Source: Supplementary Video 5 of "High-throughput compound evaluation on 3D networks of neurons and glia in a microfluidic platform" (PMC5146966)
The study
The authors culture human iPSC-derived neurons and glia in Matrigel in the microfluidic chips of a 96-chip plate (OrganoPlate) and test whether these 3D cultures can be used to evaluate compounds.

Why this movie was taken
It is one of a set of recordings made before and after adding medium, GABA or TTX; here it is 100 µM GABA. Human iPSC-derived iCell neurons, day 7 in the gel channel, are loaded with the calcium dye Fluo-4 AM. Colour codes intracellular calcium: warmer means higher. Wide-field imaging, 20x, acquired at 20 Hz, bleach-corrected. There is one panel, labelled "Baseline" and later "GABA". Baseline was recorded for 30 s, recording was halted while GABA was added to the medium inlet and outlet wells, and it resumed 30 s after addition, so the two parts are not continuous. The printed clock reads 00:00 on the first frame and 00:30 on the last GABA frame, so it probably restarts. The movie has 120 frames; no scale bar is visible in the frames shown.

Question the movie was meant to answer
Does the calcium signal of the neurons differ between the baseline and GABA recordings, and if so, how and where?

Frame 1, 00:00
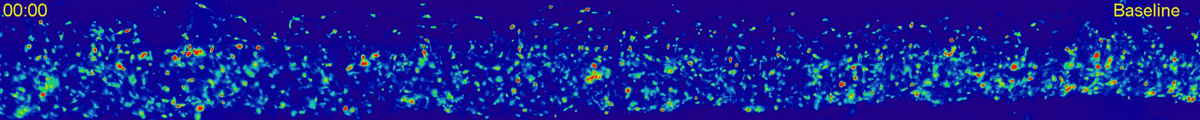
Human iPSC-derived neurons, a week into culture in Matrigel, fill the gel channel as a three-dimensional population of separate cell bodies and small clusters. Most somata show low to intermediate Fluo-4 signal, while a scattered minority are much higher, including one at the edge of a cluster in the close-up. Faint strands near some somata are probably neurites, though most fine processes are too dim or out of focus to follow.

In neurons generally, pumps and exchangers hold resting cytosolic calcium near 100 nM; a burst of spikes opens voltage-gated channels, so calcium rises quickly and is cleared over a second or more. Fluo-4 therefore reports firing indirectly. GABA, added later, should open chloride-permeable GABA-A receptors. If internal chloride is low, that clamps or shunts the membrane and should quiet calcium transients; in immature neurons, which often hold high chloride, it can instead depolarise the cell and raise calcium. Which applies to these week-old cells is open.

This frame is the untreated baseline, with calcium signal uneven from cell to cell and high cells spread along the channel. One frame cannot separate firing neurons from steadily bright ones, because dye loading, stressed cells and overlapping somata in wide-field also raise the signal. Changes over time within each cell will decide.

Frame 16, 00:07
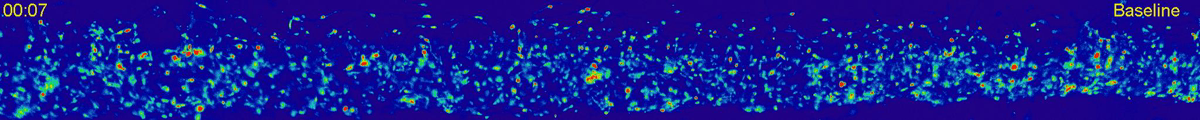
Individual untreated neurons are already active in these seven seconds, each on its own schedule. One neuron at the edge of the cell mass brightens from about 00:02 and has nearly doubled its Fluo-4 signal by 00:07; another more than doubles between 00:00 and 00:06; a third climbs from about 00:03 to a peak near 00:06 and is starting to fall at 00:07. A few others go up and down within two to four seconds. Such rises fit runs of spikes opening voltage-gated calcium channels, with pumps and exchangers clearing the load between runs, although release from stores could add to them. Neighbours keep their own levels, and no rise sweeps through the channel.

Most somata do not fire visibly. The brightest ones mainly stay bright, which suggests sustained calcium, heavy dye loading or stacked cells rather than single transients.

Many bright cells also sink slightly together, and the elongated soma beside the close-up cluster loses about a quarter of its signal. A decline shared by so many cells is probably residual bleaching or focus drift as much as calcium clearance.

Baseline activity is therefore real but limited to scattered, unsynchronised cells.

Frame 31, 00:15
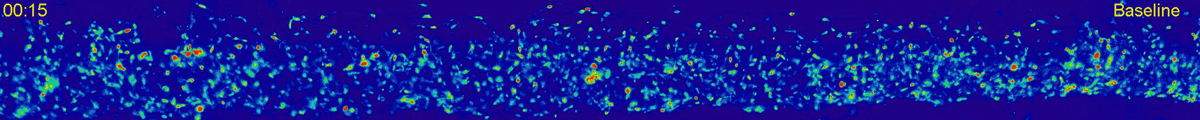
One neuron in a small cluster now raises its calcium on its own. Its soma is steady at an intermediate Fluo-4 level until about 00:09, starts to brighten by 00:10, climbs through about 00:13 and is still high at 00:15. It began the recording at a similar high level, so it is probably rising and falling repeatedly rather than firing once. Somata touching or lying close to it hold their levels, so the rise does not visibly spread through synapses or gap junctions.

A climb over roughly three seconds is slower than the near-instant rise expected from one spike or a brief burst. More likely, calcium is building up faster than pumps clear it, through repeated firing with entry via voltage-gated channels or through release from internal stores; Fluo-4 alone cannot separate these.

Other neurons act at different times. One rises by more than half between about 00:11 and 00:15. Another doubles within a second near 00:12 and decays over about three seconds, the sharp-rise, slow-fall shape expected of a burst followed by clearance. A third sinks steadily until 00:14 and then turns sharply upward.

Activity in the untreated culture is thus confined to a small share of cells and is unsynchronised, while most bright somata stay bright or fade slightly.

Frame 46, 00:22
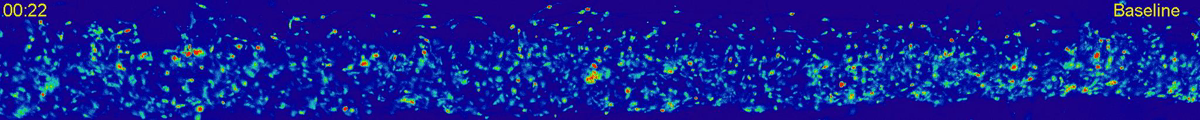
Several neurons complete clear calcium transients in this interval, each at its own time. The largest followed here starts near its lowest level at about 00:14, more than triples its Fluo-4 signal by 00:18 and is falling back by 00:22. Another spikes near 00:16 and is down within two to three seconds. A third jumps about threefold between 00:18 and 00:20, then decays gradually; it made a smaller spike near 00:12, so the same neuron is firing repeatedly. In the close-up, a more modest event runs from about 00:18 to 00:22.

Fast rises and slower recoveries fit bursts of spikes admitting calcium through voltage-gated channels, followed by clearance through pumps and exchangers. Release from internal stores could look similar in the slower events. Repetition in one cell points to intrinsic firing or to input that its neighbours do not visibly share.

A soma near the close-up cell declines slowly while that cell rises, so a shared focus shift or bleach-correction error cannot explain the rise. A persistently high soma with a short process does not change, so high signal alone still does not identify a firing cell.

No wave crosses the channel, and the active cells remain a small minority.

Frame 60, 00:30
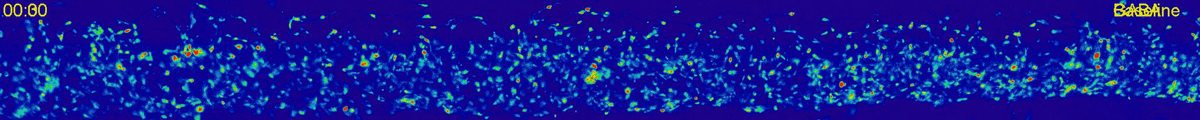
Neurons that fired earlier fire again. The cell with the large transient at 00:14 to 00:22 rises once more from about 00:23, peaks near 00:25 and is back down by 00:28. The repeatedly spiking neuron rises in two steps from about 00:25 and is still high at 00:29. The cluster neuron seen climbing at 00:10 had dipped and now climbs again from 00:23. Near the edge of a loose group, a small solitary rise runs from about 00:24 to 00:27. Recurrence at intervals of roughly 6 to 15 seconds fits bouts of firing, with calcium entry through voltage-gated channels and then clearance, although store release remains possible. Neighbours hold their levels, so these rises do not recruit them.

The baseline half therefore ends without a network burst: a small share of neurons is active, repeatedly but out of step, perhaps because synaptic coupling is still weak at one week, though that is a guess. Meanwhile the area of high signal has shrunk by about 30% since the first frame, before any GABA, so a slow loss of signal is already part of the background.

The last frame carries both labels, but the cells are still those of the baseline recording. The change to the GABA recording comes in the next frame.

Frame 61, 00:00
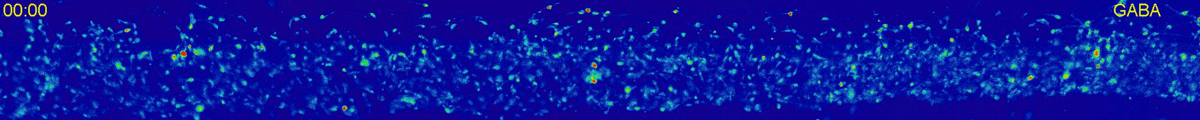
Thirty seconds after GABA was added, most neurons show less Fluo-4 signal and far fewer somata stand high along the channel. The typical soma has about two-thirds of its late-baseline level on the colour scale; roughly two in three have dropped by more than a quarter, while about one in ten is brighter. The drop is complete in the first frame, so it happened during the unrecorded halt. In the sister recording with medium alone, the typical soma is unchanged across the same gap, so adding liquid and restarting do not by themselves explain the overall fall.

iCell neurons carry bicuculline-sensitive GABA-A currents from two days after plating, and rest at only about -33 mV in their first week [PMC8395001]. Opening chloride channels in such depolarised cells would probably hyperpolarise or shunt them and close voltage-gated calcium channels, even with fairly high internal chloride. No population-wide rise is seen, though a brief one could have passed unrecorded.

Focus has also shifted: a soma now appears ring-like, the main cell mass is hazier, and somata and processes along the sparse long margin are clear. The margin loses least and the opposite side most. The medium recording shows a similar gradient, so where the loss is deepest is probably a focus effect. Lower signal is not yet proof of less firing.

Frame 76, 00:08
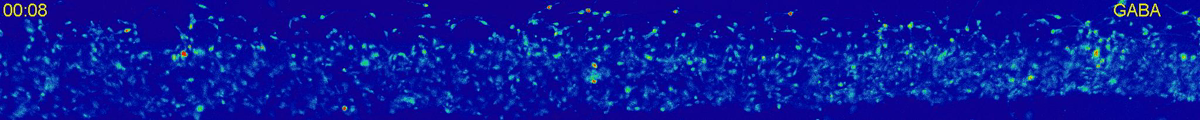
In GABA, one neuron loses its high calcium almost completely. Its soma is high as recording resumes, is clearly falling by 00:03, and sinks steadily until by 00:08 it barely stands out from the dim cells around it. At the end of baseline this place held almost no signal, so the neuron probably rose during the halt, and what is seen is the tail of that rise. It could have fired spontaneously or been depolarised briefly by GABA before inhibition or clearance took over; a cell brought into focus, or dye leaking from a damaged cell, is also possible. Nearby somata keep their levels or dim only slightly, so focus or bleaching alone does not explain the fall.

Other neurons still raise their calcium in GABA. One nearly doubles from about 00:03 to 00:08, while its neighbours stay level. Another more than doubles between about 00:03 and 00:05 and holds, and a small soma in the close-up climbs slowly to about 00:07. These rises fit firing that escapes inhibition, though depolarising GABA or store release would look similar.

Most other high somata fade slightly, and no network event appears. GABA has therefore not silenced every cell, and its action cannot be read from one falling neuron.

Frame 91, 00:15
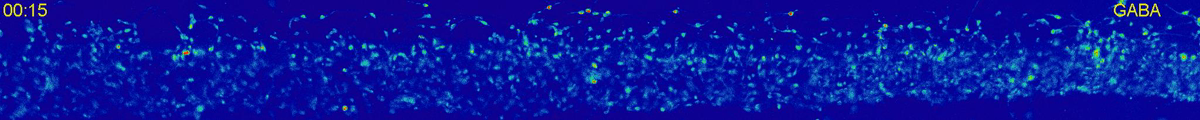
One neuron begins a strong calcium rise in GABA while others lose calcium. Toward the close-up end of the channel, a small round soma brightens from about 00:10 and has roughly doubled its Fluo-4 signal by 00:15, still climbing. Over the same seconds a bright soma near it halves, from about 00:11 to 00:15, so focus cannot have carried both cells the same way. A climb lasting five seconds or more suggests sustained firing, GABA depolarising a high-chloride cell, or store release; a GABA-A action that only inhibits would not predict it.

In the close-up, one small soma in a loose group is steady until about 00:10, falls to about half by 00:14 and stays low, while its neighbour keeps its signal. Such a cell-specific drop fits calcium entry stopping and pumps clearing the remainder, although that neuron could have ended a spontaneous event without GABA acting. The neuron that nearly doubled in the first seconds of this recording peaks near 00:09 and eases back.

Several of the brightest somata elsewhere, including a pair in a mid-channel cluster, sink slowly. Bright cells faded in the same way during baseline, so residual bleaching or drift explains this as well as GABA does. No coordinated event appears: GABA neither excites the population together here nor abolishes every rise.

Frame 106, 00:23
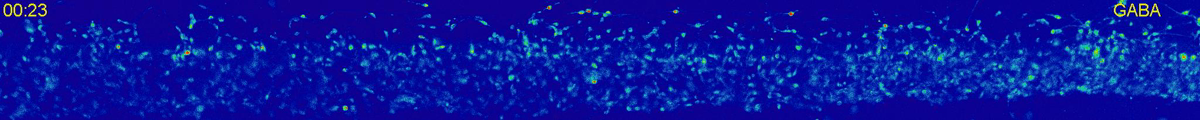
Firing-like transients continue in GABA, and one is among the largest in the recording. The round soma that began climbing at about 00:10 reaches nearly three times its starting level at 00:18 to 00:20 and is declining by 00:23. A rise of eight seconds followed by a slow fall is longer than most baseline transients; prolonged firing, or depolarisation by GABA in a cell with high chloride, could sustain it, and store release could too.

In the close-up, a small soma rises from about 00:18, peaks around 00:20 and is nearly back by 00:23, while the larger soma beside it barely changes. This is its second such event in GABA. At the edge of the cell mass, a neuron that was active at baseline jumps about fourfold near 00:21 and starts to decay, a burst-like shape. Another soma begins a steady climb at about 00:19. Each acts alone, so these are single-cell events rather than network firing.

Some somata lose calcium without first rising in this interval, and several persistently bright ones dim slightly further, which drift or bleaching could also produce.

GABA has therefore not abolished spontaneous transients in at least four neurons. Any inhibition is partial or limited to some cells.

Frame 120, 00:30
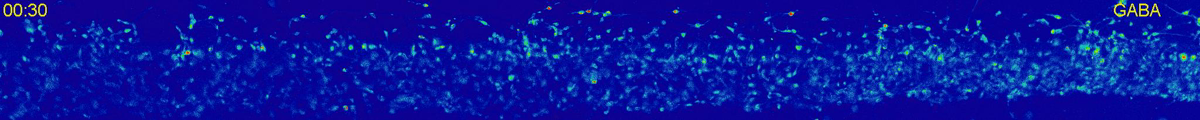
Neurons active in GABA now mostly return toward rest. One soma, still climbing from about 00:19, is high at 00:23 and 00:24, clearly lower by 00:26, and close to its dim neighbours by 00:28 to 00:30: the falling limb of a complete transient of about ten seconds. The large, long transient nearby also runs down through 00:30 to its starting level. The neuron at the edge of the cell mass fires a second sharp rise at 00:24, three seconds after its first, and decays over about three seconds. Adjacent somata hold their levels, so focus or bleaching is an unlikely cause. Pumps and exchangers clearing calcium after bursts explain these falls without needing GABA to cut the bursts short. A few somata rise modestly.

Bright somata elsewhere fade slightly or persist, probably reflecting dye load or calcium held up without firing. No population event appears.

The GABA recording therefore ends with lower overall signal than baseline but with individual neurons still active. The signal step fits partial inhibition and gives no sign of lasting network-wide excitation. Transients were somewhat fewer and smaller than at baseline, but mainly in the part of the cell mass that lost focus, so the case for less firing stays suggestive.

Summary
Human iPSC-derived neurons, a week into 3D culture, keep cytosolic calcium low through pumps and exchangers. Firing admits calcium through voltage-gated channels, and Fluo-4 reports this indirectly. At baseline, most somata changed little, but a minority of roughly 4 to 5% made clear rises and falls, some repeatedly: one neuron more than tripled its signal at 00:14–00:18 and rose again at 00:23–00:25. Events were unsynchronised, neighbours were not visibly recruited, and no network burst appeared. Bright cells also faded slowly: the area of high signal shrank by about 30% before any GABA.

When recording resumed 30 seconds after GABA addition, the typical soma had about two-thirds of its late-baseline signal. Single neurons then rose and fell alone. One large transient rose from 00:10, peaked near 00:19 and ended by 00:30, and a neuron active at baseline fired twice, at 00:21 and 00:24. GABA-A currents are established in iCell neurons, which rest near -33 mV in their first week [PMC8395001], so chloride conductance would probably hyperpolarise or shunt them and reduce calcium entry. The receptors were not tested here.

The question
Yes, the recordings differ, mainly by a step across the unrecorded halt: high-signal area drops from about 4.6% to 1.5% of the field, along the whole channel. In the sister medium recording it barely changes (about 3.5% to 3.3%), so an effect of GABA is the likelier explanation; in the TTX recording the fall is deeper. Each is a single chip. The slow decline within the GABA recording is not specific, because bright cells also faded in baseline and in medium.

Where the loss is deepest says little about the neurons. It is greatest in the main cell mass and least along one long margin, but medium addition produces a similar gradient, which points to a focus change. Clear transients in the same somata fell from 34 to 15, against 46 to 49 with medium and 31 to 2 with TTX. However, the whole loss lies in the part of the cell mass that became hazier, where dimmer signal also hides small events; elsewhere the count was 10 and then 9. Scaled to each cell's own level, the active share hardly changed (4.9% and 4.4%). Lower signal is clear; less firing is suggested, not shown. Partial inhibition fits better than sustained excitation.

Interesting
Neurons along the sparse long margin keep more signal under GABA. They could have weaker GABA-A responses or higher internal chloride, but the matching gradient with medium makes focus the better explanation. Confidence in a biological cause is very low. Confocal stacks with a calcium-insensitive reference dye would separate these.

One neuron with almost no signal at the end of baseline was high when recording resumed, then lost its calcium by 00:08. It may have fired spontaneously, been briefly excited by GABA, or come into focus. Confidence is moderate in the rise, low in its cause. Recording without a halt, with and without a GABA-A blocker, would test it.

Some neurons keep firing-like transients in GABA, including one active at baseline, and the largest lasted longer than most baseline events. Response may differ between cells, through receptor number, chloride or neuron type. Confidence is low to moderate. Gramicidin perforated-patch recording during imaging, followed by subtype staining, could link response to identity.

